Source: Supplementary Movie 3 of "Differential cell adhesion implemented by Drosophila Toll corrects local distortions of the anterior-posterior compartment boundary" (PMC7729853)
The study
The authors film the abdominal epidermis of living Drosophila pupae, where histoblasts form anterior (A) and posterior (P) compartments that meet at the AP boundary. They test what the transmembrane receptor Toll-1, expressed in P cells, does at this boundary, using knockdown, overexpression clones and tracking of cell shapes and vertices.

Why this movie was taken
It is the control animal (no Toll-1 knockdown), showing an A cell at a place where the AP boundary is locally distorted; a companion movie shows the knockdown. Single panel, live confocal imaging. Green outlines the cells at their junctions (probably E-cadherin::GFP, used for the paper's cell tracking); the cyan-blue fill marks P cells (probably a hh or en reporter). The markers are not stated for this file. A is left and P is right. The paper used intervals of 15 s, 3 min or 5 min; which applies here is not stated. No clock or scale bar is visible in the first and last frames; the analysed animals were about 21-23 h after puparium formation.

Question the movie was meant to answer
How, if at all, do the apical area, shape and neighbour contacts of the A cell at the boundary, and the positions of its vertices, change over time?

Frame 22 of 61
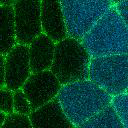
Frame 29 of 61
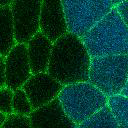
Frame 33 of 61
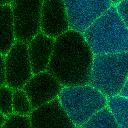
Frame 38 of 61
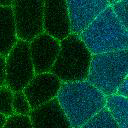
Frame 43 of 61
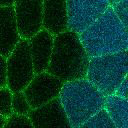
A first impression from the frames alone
A transient P-marker strip with its own inner edge forms a double contour under the A-cell apex. Seen: around frames 23-28 and 47-51 the P marker occupies a strip anterior to the labelled junction, ending at a fairly distinct inner edge instead of fading smoothly. It recedes almost completely around frames 37-40 and does not reliably follow A-cell area. Inference: the middle P cell may tilt its lateral face, or push a subapical or basal protrusion, beneath the A cell, so the compartment interface would be interdigitated in depth and move independently of the adherens junction. Focus change is the main alternative.

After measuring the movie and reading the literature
Neighbour-cell marker moves under another cell's edge
In one living fly epidermal cell, marker from the neighbouring compartment repeatedly appears inside the cell's surface outline and disappears again, probably because the wall between the two cells changes its lean below the surface, although no depth images exist to prove it.

First the limit: the test that would decide the matter, a view in depth, cannot be run on these files. What follows is one control A cell and one knockdown A cell.

The first reader saw posterior (P) marker inside the edge of the protruding anterior (A) cell. It is there. With outlines taken from the green junctions and bleed-through removed, the marker reaches 40-53% of the P level inside the A cell at frames 9-12, 23-28 and 47-51 and is absent at 37-40, where it ends within two pixels of the junction. Blur alone cannot do that. A sharp inner edge is present in 8 of 19 strip frames fitted; the others fade.

It is local to this cell. All three of its P contacts rise and fall together, while 2 of 2 usable contacts of other A cells stay flat. A whole-field focus shift is therefore unlikely. A rise and fall of this one cell through the image plane is not excluded: the three contacts drop together between frames 53 and 54, and the strip fades in brightness as well as changing place. My edge-position trace jumps with brightness, so I do not use it as evidence for sliding.

The strip does not follow the cell's area: it is strong at 2 of 3 expansions and also during one contraction (p 0.52).

The knockdown companion is the only other movie with a P marker. There the mismatch is mostly mirrored: a dim zone on the P side, as if A lay beneath P. At the middle contact it follows the pulse (6-frame changes 0.79 and -0.80), and the dim zone nearly closes at 3 of 4 large expansions. Against a simple rule, it stays open at the first expansion and at a smaller one, and a neighbouring cell's contact has a changing dim zone of its own. The statistics rest on a few pulses.

My reading is that the side walls lean, and that the lean changes over minutes (0.6). A local height change is the main rival (0.28); an active protrusion fits poorly. Lean is inferred; its cause and any role of Toll-1 are untested.

The paper plots area, mixing index and vertex distance of very probably this cell in Fig. 5c and Supplementary Fig. 6g, all at the junctions. I found nothing about wall lean in the parts read; Figs 2 and 3 were not viewed. The nearest paper opened, on mouse lung, shows that cell contacts differ with depth and change with time. What remains is a modest, single-cell example at a compartment boundary, and a caution that apical outlines need not mark that boundary deeper down.

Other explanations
(1) Local height change: a fixed leaning wall, with this A cell doming through the imaged plane. For: all three contacts co-vary and drop together at frame 54; strip fades in intensity; plane or projection not stated. Against: brightness of this cell's own A-A junctions does not track the strip (rho 0.06, -0.21); the middle junction brightens (0.47), but that is not a clean test because the P marker is also displayed partly in green. 0.28. (2) Whole-field focus change. Against: 2 of 2 control contacts flat; sharpness falls smoothly. For: brightness of some distant junctions correlates with the strip (A-A 8-9 -0.46, A-P 6-5 0.43, P-P 2-3 -0.32; a check, not significance-tested). 0.04. (3) Active subapical P protrusion. For: sharp plateau in frames such as 25 and 49. Against: broad band without a tip; mirrored arrangement in Movie 4. Untested without a P membrane marker. 0.06. (4) Bleed, chroma blur or outline error. Against: zero at 37-40, overlays sit on the junction. 0.02. In Movie 4 blur rises and signal falls steadily (gradient 4.4 to 2.2), so late frames are less reliable.

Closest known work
Nearest paper opened: PMC8570695 (keyword passages), mouse lung epithelium: cell outlines and neighbours differ along the apical-basal axis and change with time. Same: contacts vary with depth and time. Differs: pseudostratified tissue, no compartment boundary, no apical pulses, explained largely by nuclear position. What remains as new is narrow: marker-visible mismatch between apical junction and compartment interface at a distorted A-P boundary, changing within minutes, in one control and one knockdown cell. Abstracts only, not opened: PMC4656187 (amnioserosa apical pulses, 1.5-6 min), PMC11175506 (larval histoblast junction folding), PMC8335404 (pupal histoblast dynamic protrusions), PMC8995095 (subapical lateral protrusions, chick). Recalled and searched for without success: a paper on amnioserosa apical oscillation and basolateral coupling; a lead only, possibly closer than anything above.

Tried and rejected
Global focus or bleaching as sole cause (2 of 2 control contacts flat). Coupling to A-cell area in the main movie (rho 0.19, p 0.52; best positive lagged value 0.20; at lag -12 it is -0.45, not significance-tested). Coupling to areas of neighbours (within about +/-0.31, not significance-tested; P cells at the margin are cut by the frame). A measured sliding inner edge: withdrawn, because the threshold position jumps with intensity. Junction dimming with the strip: not found. Movie 4 control contact (A6-lower P): no relation to A area (p 0.88, 0.78; changes p 0.72, 0.24), but it carries its own changing deficit of about 0.22-0.48, so wall lean there is not confined to the protruding cell.

